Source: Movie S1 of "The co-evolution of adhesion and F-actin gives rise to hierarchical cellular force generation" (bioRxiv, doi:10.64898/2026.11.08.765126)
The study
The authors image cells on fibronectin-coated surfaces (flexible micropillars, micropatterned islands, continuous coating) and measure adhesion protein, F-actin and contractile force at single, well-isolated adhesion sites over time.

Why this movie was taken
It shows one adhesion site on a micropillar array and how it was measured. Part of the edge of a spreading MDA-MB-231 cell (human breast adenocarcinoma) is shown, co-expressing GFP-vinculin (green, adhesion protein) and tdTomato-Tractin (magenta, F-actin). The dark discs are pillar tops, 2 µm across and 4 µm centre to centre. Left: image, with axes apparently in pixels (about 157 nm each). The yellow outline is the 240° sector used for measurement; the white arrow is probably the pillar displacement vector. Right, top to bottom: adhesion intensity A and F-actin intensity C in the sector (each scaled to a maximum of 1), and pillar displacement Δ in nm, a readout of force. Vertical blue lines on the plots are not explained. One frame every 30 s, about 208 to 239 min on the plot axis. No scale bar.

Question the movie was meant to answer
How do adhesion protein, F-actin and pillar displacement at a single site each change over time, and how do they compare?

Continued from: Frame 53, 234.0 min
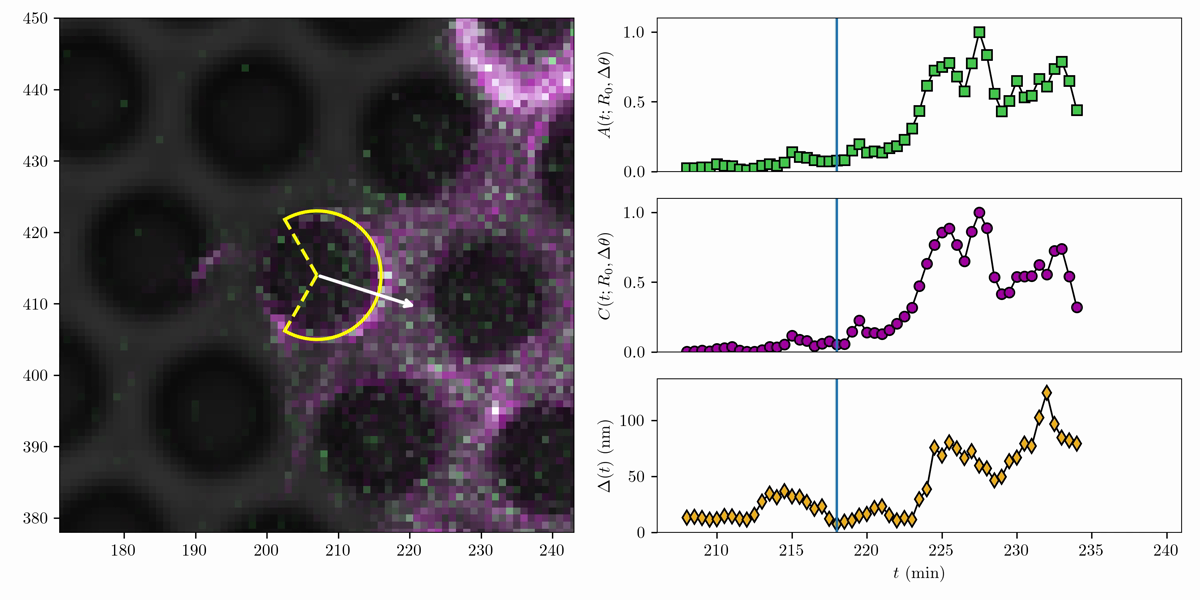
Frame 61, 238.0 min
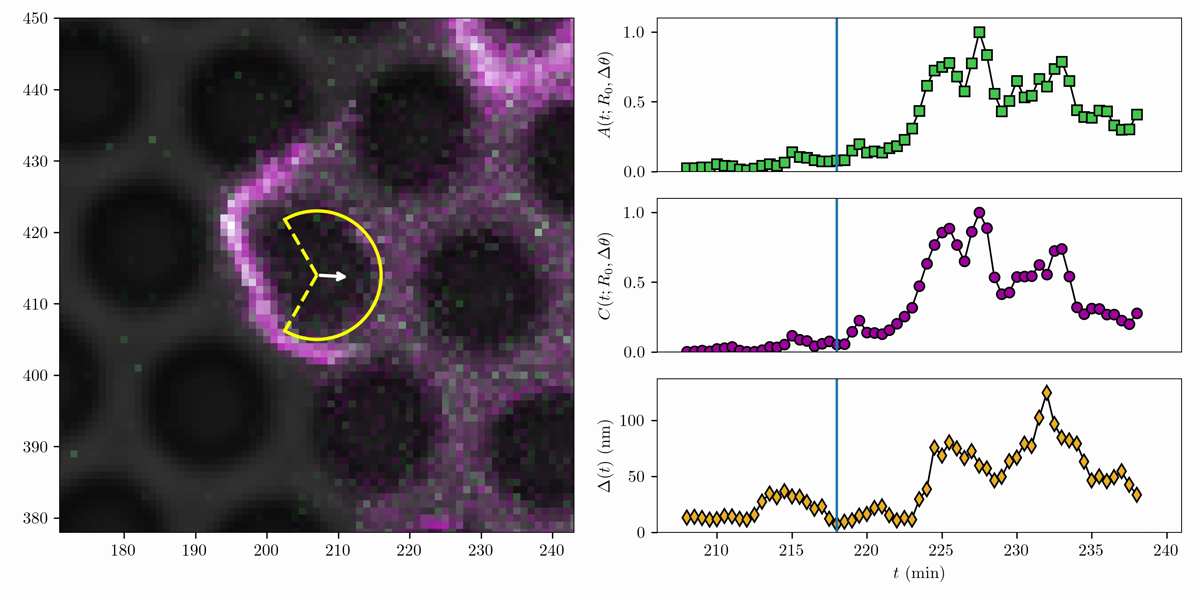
The cell gradually unloads the pillar while its front flickers on the outer side, then abruptly rebuilds a protrusive front beyond it. Displacement falls from about 79 to 46 nm between 234.0 and 235.0 min, although vinculin and F-actin in the sector drop only slightly. My suggestion of a stable set of links holding about 80 nm therefore looks wrong: many probably slipped, or the contractile pull on them weakened. At 235.0 a bright F-actin crescent with a thin trailing process flares on the pillar's outer flank, mostly outside the sector, and is gone by 236.0, so this is a brief protrusive burst rather than reinforcement of the loaded side. Some hold remains, because displacement stays near 46–54 nm, directed toward the cell, until 237.0, while vinculin and F-actin drift down to about 0.30 and 0.20 by 237.5.

By 238.0 a dense, angular F-actin rim lies nearly 1 µm past the pillar, and about 2 µm at its corner, absent 30 s earlier. A burst of polymerisation probably re-extended thin lamella still in place. The rim lies mostly outside the sector, so F-actin rises only to 0.28 and vinculin to 0.41. Displacement meanwhile continues down to about 33 nm, so renewed protrusion does not itself bring immediate pull.

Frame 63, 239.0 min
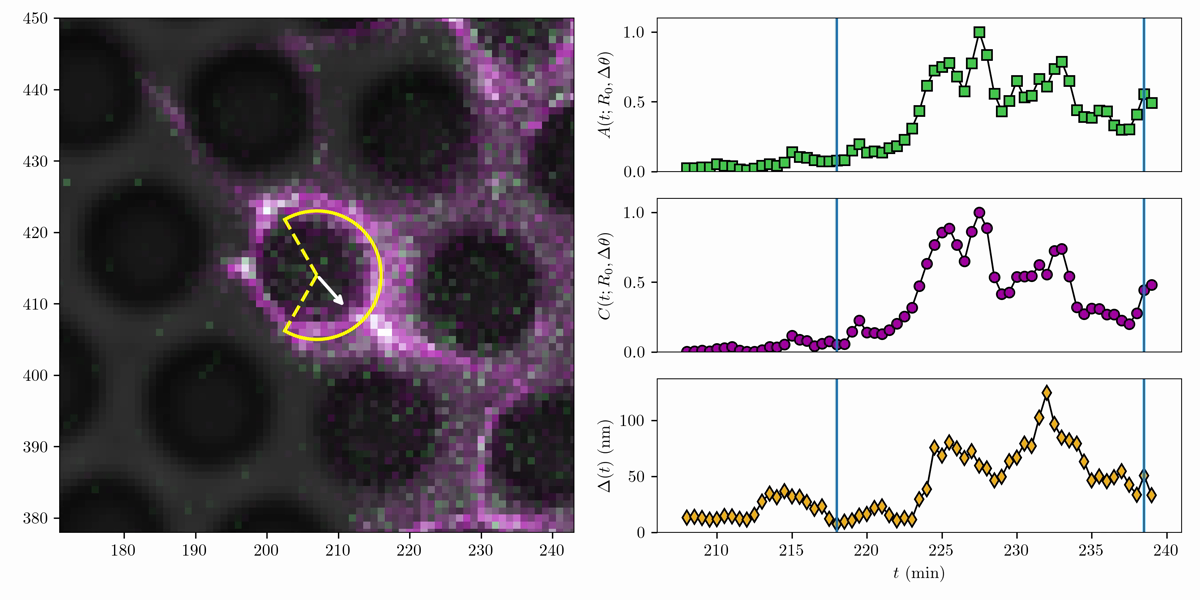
The cell draws its new front back onto the pillar and reinforces the adhesion site, but its pull does not recover. At 238.5 min the outer F-actin rim splits into processes reaching past the pillar while dense actin gathers along its flank and into the gap toward the cell. By 239.0 the front has collapsed to a thin ring, with its brightest actin and vinculin overlap toward the cell. Inside the sector, F-actin rises from 0.28 to 0.48 and vinculin from 0.41 to 0.56, easing to 0.49, partly because the rim has moved into the measured area.

Displacement jumps from 33 to 51 nm, mostly along the edge and slightly outward, then returns to about 33 nm, obliquely toward the cell. Uneven pulling or tracking bias could explain that single point. The second line, at 238.5, fits the pair marking the start and end of the followed adhesion. It falls while vinculin is rising again, not at the minimum near 237.5, so complete disassembly is not seen here and a new assembly event may be starting on the remnant of the old one.

Across the movie, vinculin and F-actin rise and fall almost together (correlation 0.98). Force shares the broad course of both (0.82 with vinculin, 0.78 with F-actin) but much less of the detail once the pillar is held (about 0.45 for each from 225 to 238 min). Force therefore probably depends on how links are loaded as well as on their number.

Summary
An MDA-MB-231 cell probes a fibronectin pillar by repeated protrusion and retraction before holding it. In such cells actin polymerisation advances the edge, integrin–talin links couple actin to fibronectin, and vinculin reinforces loaded links. A brief touch at 211 min leaves no pull. From 212.5 to 218 min, a second contact produces about 35 nm of displacement with little vinculin, then releases. Further protrusions at 218.5–222 min also fail to hold. From 222 min vinculin and F-actin build up together, and by 224.5 min the front encircles the pillar. Displacement jumps from about 12 nm at 223 to 76 nm at 224.5.

The cell then keeps its hold while remodelling it. Vinculin and F-actin peak at 227.5 min, fall by more than half by 229, recover by 233 and fall again until about 237. Displacement dips near 229, reaches about 125 nm at 232, and declines to about 33 nm at 239, even as a new front raises both signals. Loaded links probably form, slip and re-form, although individual links and myosin are not visible.

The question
Partly answered. Vinculin and F-actin fluctuate nearly in step throughout (correlation 0.98), with shared maxima at 219.5, 225.5, 227.5 and 233 min. Their ratio drifts, however, from about 0.93 at 223–228 to 1.08 at 229.5–233 and 1.39 at 233.5–238, so vinculin outlasts F-actin at the site; elsewhere in the cell the ratio rises only about a tenth, so reporter loss explains little of this. Displacement follows the broad rise and fall of both, slightly better for vinculin (0.82) than for F-actin (0.78), but not the details: it lags the build-up at 223–224.5, falls while both reach their maxima at 227.5, and peaks at 232 with both near 0.6. From 225 to 238 min its correlation with either is only about 0.45. The plots at 225, 230.5 and 239 min show this best.

The movie does not establish cause. It shows one site, diffuse vinculin may contribute, F-actin outside the sector is missed, and the rest position is uncertain by several nanometres.

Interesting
1. F-actin on the outer side of the held pillar surges and fades six times, near 225, 227.5, 230, 232, 235 and 238 min, every 2–3 minutes. Actin assembly may be intrinsically excitable and drive vinculin turnover; in other cells integrins engage the matrix downstream of travelling F-actin waves (PMC3206032). The repetition is clear, but at one frame per 30 s strict periodicity and cause are uncertain. Longer, faster recordings with Arp2/3 or formin inhibition would test this.

2. The second contact moves the pillar while vinculin is only about 0.03–0.14 of maximum. Talin links might transmit early force without much vinculin. That would be unusual, because in maturing nascent adhesions of epithelial cells talin and vinculin arrive together, just before traction rises (PMC8009661). Confidence is low, because the pull runs along the edge and tracking or drift error is possible. Imaging talin alongside vinculin, in normal and vinculin-depleted cells with uncontacted reference pillars, would test this.

3. Dense F-actin leaves the neighbouring pillar as it encloses the measured one (220 versus 225 min). The cell may concentrate assembly at its newest front contact. The shift is clear, but local recruitment is a guess. Photoactivated actin would separate new assembly from filament transport, and measuring both pillars would show whether load moves too.

